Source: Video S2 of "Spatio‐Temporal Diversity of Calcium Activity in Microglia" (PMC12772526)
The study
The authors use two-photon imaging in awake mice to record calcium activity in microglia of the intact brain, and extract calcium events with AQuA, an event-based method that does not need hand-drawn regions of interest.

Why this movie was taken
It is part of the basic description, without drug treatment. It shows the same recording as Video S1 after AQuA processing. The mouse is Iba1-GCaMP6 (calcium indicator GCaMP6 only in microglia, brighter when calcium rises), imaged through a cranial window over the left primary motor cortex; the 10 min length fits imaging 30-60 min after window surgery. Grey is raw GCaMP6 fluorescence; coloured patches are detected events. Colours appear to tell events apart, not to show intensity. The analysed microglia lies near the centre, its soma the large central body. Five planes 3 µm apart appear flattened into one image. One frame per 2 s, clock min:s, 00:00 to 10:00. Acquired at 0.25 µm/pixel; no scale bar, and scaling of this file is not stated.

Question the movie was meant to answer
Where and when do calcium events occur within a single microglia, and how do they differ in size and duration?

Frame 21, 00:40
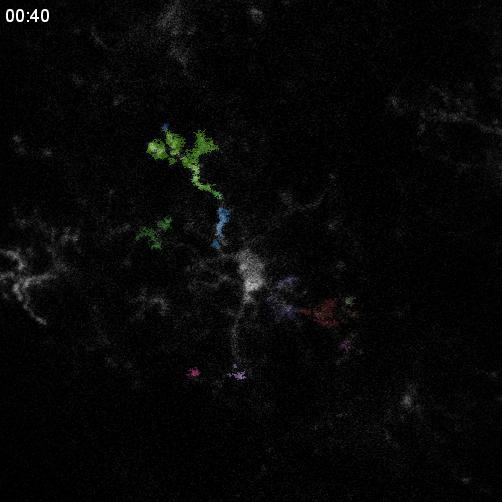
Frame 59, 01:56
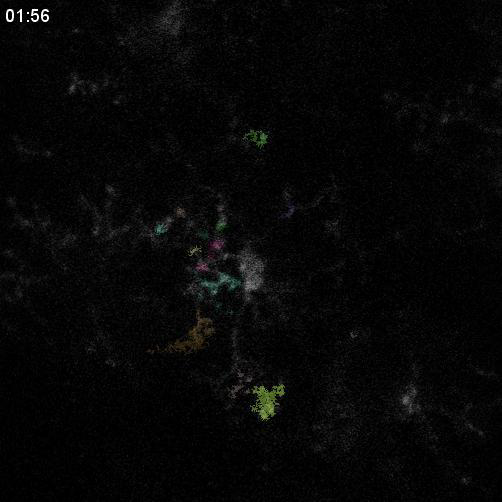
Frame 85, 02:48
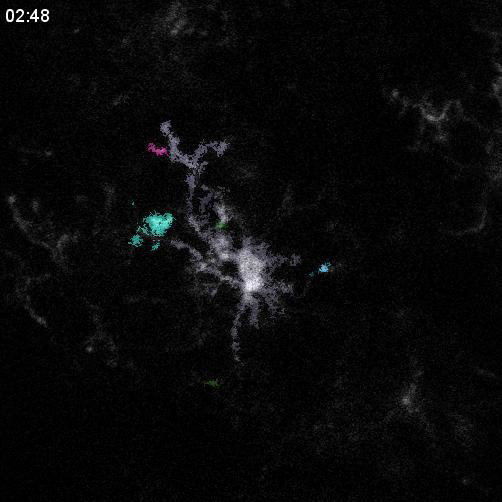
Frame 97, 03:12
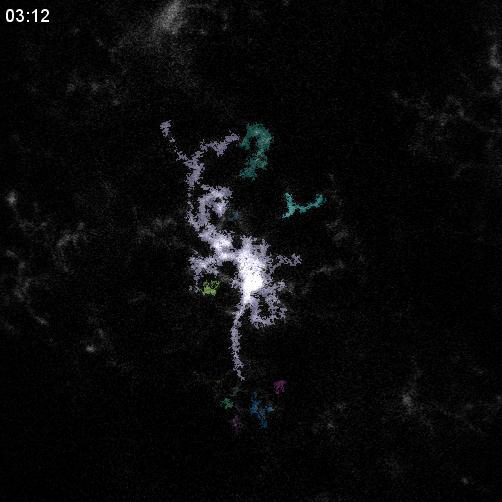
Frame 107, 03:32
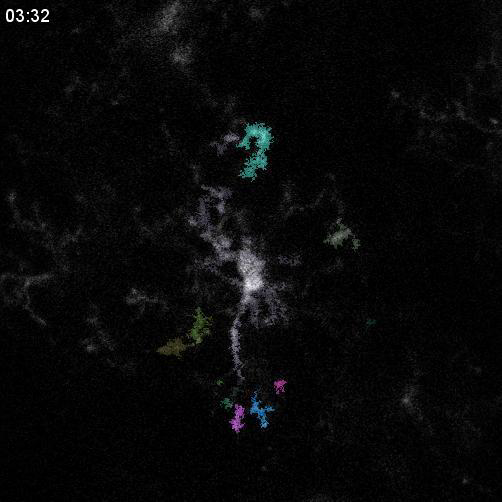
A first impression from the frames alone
Every widespread event leaves a halo of local events around its edge as the soma falls. Seen: after all four widespread events, separate domains just outside the shared territory strengthen while GCaMP6 in the soma is flat or falling. These are the upper tip and right-hand domain from 00:04 to 01:08, the upper patch and lower tips from 03:08 to 03:40, the lower tip, lateral tip and upper patch from 06:34 to 07:08, and the upper arc, lower patch and upper tip from 08:42 to 09:20. The notes treat these one by one as domains with their own timing. Together they look like a repeated centre-then-edge sequence. Known: IP3 diffusion with calcium-dependent IP3-receptor release, or ATP released by a cell, can recruit sites outward with a delay. Inference: the widespread event may trigger its own peripheral aftermath. Local events are frequent, so some overlap is expected by chance, and outer patches may belong to other cells.

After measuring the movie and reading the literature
Local microglial calcium events after large central ones
In one mouse microglia, small calcium events light up outer branches after each of four large central events (4 of 4), but outer events also occur before and between them, so this single 10-minute recording cannot show that the centre triggers the edge.

Microglia show two kinds of calcium activity here: large events filling the soma and inner branches, and small ones confined to a piece of branch. The first reader proposed that each large event is followed by small ones at the edge. The decisive tests (many cells, a second recording, blocking ATP) cannot be run; everything below is one cell with four large events.

The before/after test does not support a clear rule. Beyond 90 px, after/before onset counts are 10/4, 9/6 and 5/6 for the three events that have a before, so after exceeds before in 2 of 3.

The signals themselves are real. Raw Video S1 is the same recording without drift or repeats, and all nine domains I measured brighten there; the seven in W2-W4 reach half-rise 7-27 frames after the soma's. Fig. S5 appears to show the same cell and assigns most of these branches to it, though some tips move.

Against shuffling, 33 outer events start within 50 s after the four soma peaks where 25 are expected (p 0.04), but using event peaks removes the excess (27 against 25, p 0.39), and outer events start during soma fall no more than chance. Changing the window moves p between 0.02 and 0.55.

The strongest support is raw intensity. The inner arbor follows the soma at once, whereas the 110-130 px shell (about 27-32 um) lags by about 36 s, r 0.60. Searching all lags gives p 0.05, and 0.19 once slow trends are removed. The pooled outer shell is brighter after than before W2-W4 (p about 0.01) and has a delayed peak after 4 of 4 events, but two neighbouring regions also score 4 of 4.

Three details argue against a simple outward trigger. The third event begins at the edge: its first pixels lie about 71 px out, and a right-hand process rises 22 s before the soma. Two of three fourth-event domains rise at the soma peak. Different sectors respond each time, without a consistent outward front. Also, simultaneous contiguous activity is merged into the large patch, which biases separate edge patches towards different timing (inference).

The paper reports the ingredients: frequent local events, spread either way, pauses at branch points; Fig. S4 shows an edge-to-soma event. It does not align local events to widespread ones in what I read. Umpierre 2020 is the nearest other microglial paper; astrocytes show the opposite average order.

Most likely, ordinary process events overlap with the aftermath (about 65%). Delayed recruitment of the outer branches is not excluded (about 17-20%), and its cause is untested.

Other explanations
1) The widespread event triggers a delayed peripheral aftermath (IP3/calcium-induced release or released ATP). About 20%. For: delayed distal shell; W2 10 after vs 4 before; 7 of 7 measured W2-W4 domains rise after the soma half-rise. Against: W4 5 after vs 6 before, W3 edge-first, 2 of 3 W4 domains at the soma peak, changing territories, neighbours with similar lagged correlations. Mechanism untested: no apyrase, ATP sensor or IP3 manipulation here.

2) Slow extrinsic drive (neuronal activity, purines, arousal) reaching soma and tips at different delays. About 10%. For: the paper's text reports that TTX and clopidogrel lower process but not soma event frequency; the upper neighbour shows a similar post-minus-pre tendency (random-onset p 0.034, shift p 0.096). Against: the four neighbour regions do not share one time course; no behavioural or neuronal record.

3) Tip motility, z-movement or ownership as the sole cause. About 5%. For: Fig. S5 marks several tips unstable, including parts of the upper-left tip and right domain, and its legend says two processes overlap in z. Against: the upper arc and main processes are mapped as stable, and brightness rises are up to about five-fold. That the S5 cell is this cell is my reading of its shape.

4) AQuA or display artefact. Low for the signals, since raw Video S1 shows them; it does contribute to the apparent centre/edge split.

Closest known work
Nearest: PMC12772526 (source, opened), same recording; reports local, branch-limited events spreading either way. Left as new: only the timing claim, outer events 20-60 s after a widespread one, which is not established here.
PMC7402678 (Umpierre 2020, passages opened): awake microglia; 48% of 72 acute-window cells have process activity without somatic activity; large spreading waves with soma and processes highly synchronised after status epilepticus. Differs: no centre-then-edge aftermath in the passages read.
PMC4424843 (2015 laser injury paper, passages opened): synchronised waves across several microglia after LPS with injury, or bicuculline; none in untreated. Differs: intercellular.
PMC10791787 (2023, passages opened): slices; spontaneous transients more frequent in single processes than somata. No sequence in passages read.
PMC11089000 (2024, passages opened): astrocytes; pixelwise delay maps show distal-to-soma propagation. A suitable method; opposite average order, different cell.
PMC5553643 (abstract opening only, not opened): ATP/ADP via P2Y12/13 carries waves between BV-2 microglia; a mechanism lead, not a test.

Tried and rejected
Needed but impossible here: many cells, independent movies, a structural label, an ATP sensor or apyrase. Run: event onsets and peaks around soma peaks with two distance cutoffs, area filters and five windows, giving a weak and unstable excess. Events near the soma (<=70 px) show no excess after peaks (p 0.67 onsets, 0.87 peaks). Fraction of events starting during soma fall: chance level. Radial cross-correlation: a lag at 110-160 px, lost after removing slow trends, and neighbours reach similar r at arbitrary lags. The same measurement does find a visible case: the inner arbor tracks the soma at zero lag (r 0.91-0.94), and 70-90 px lags by 2 frames (p 0.003). Path kymographs: no consistent outward front. Delayed-peak test: 4/4 in the shell but also in the left and top neighbours and in the 70-110 px shells. Drift, bleaching, repeated frames: not the cause. A first colour-scale conversion gave no output and was rerun.

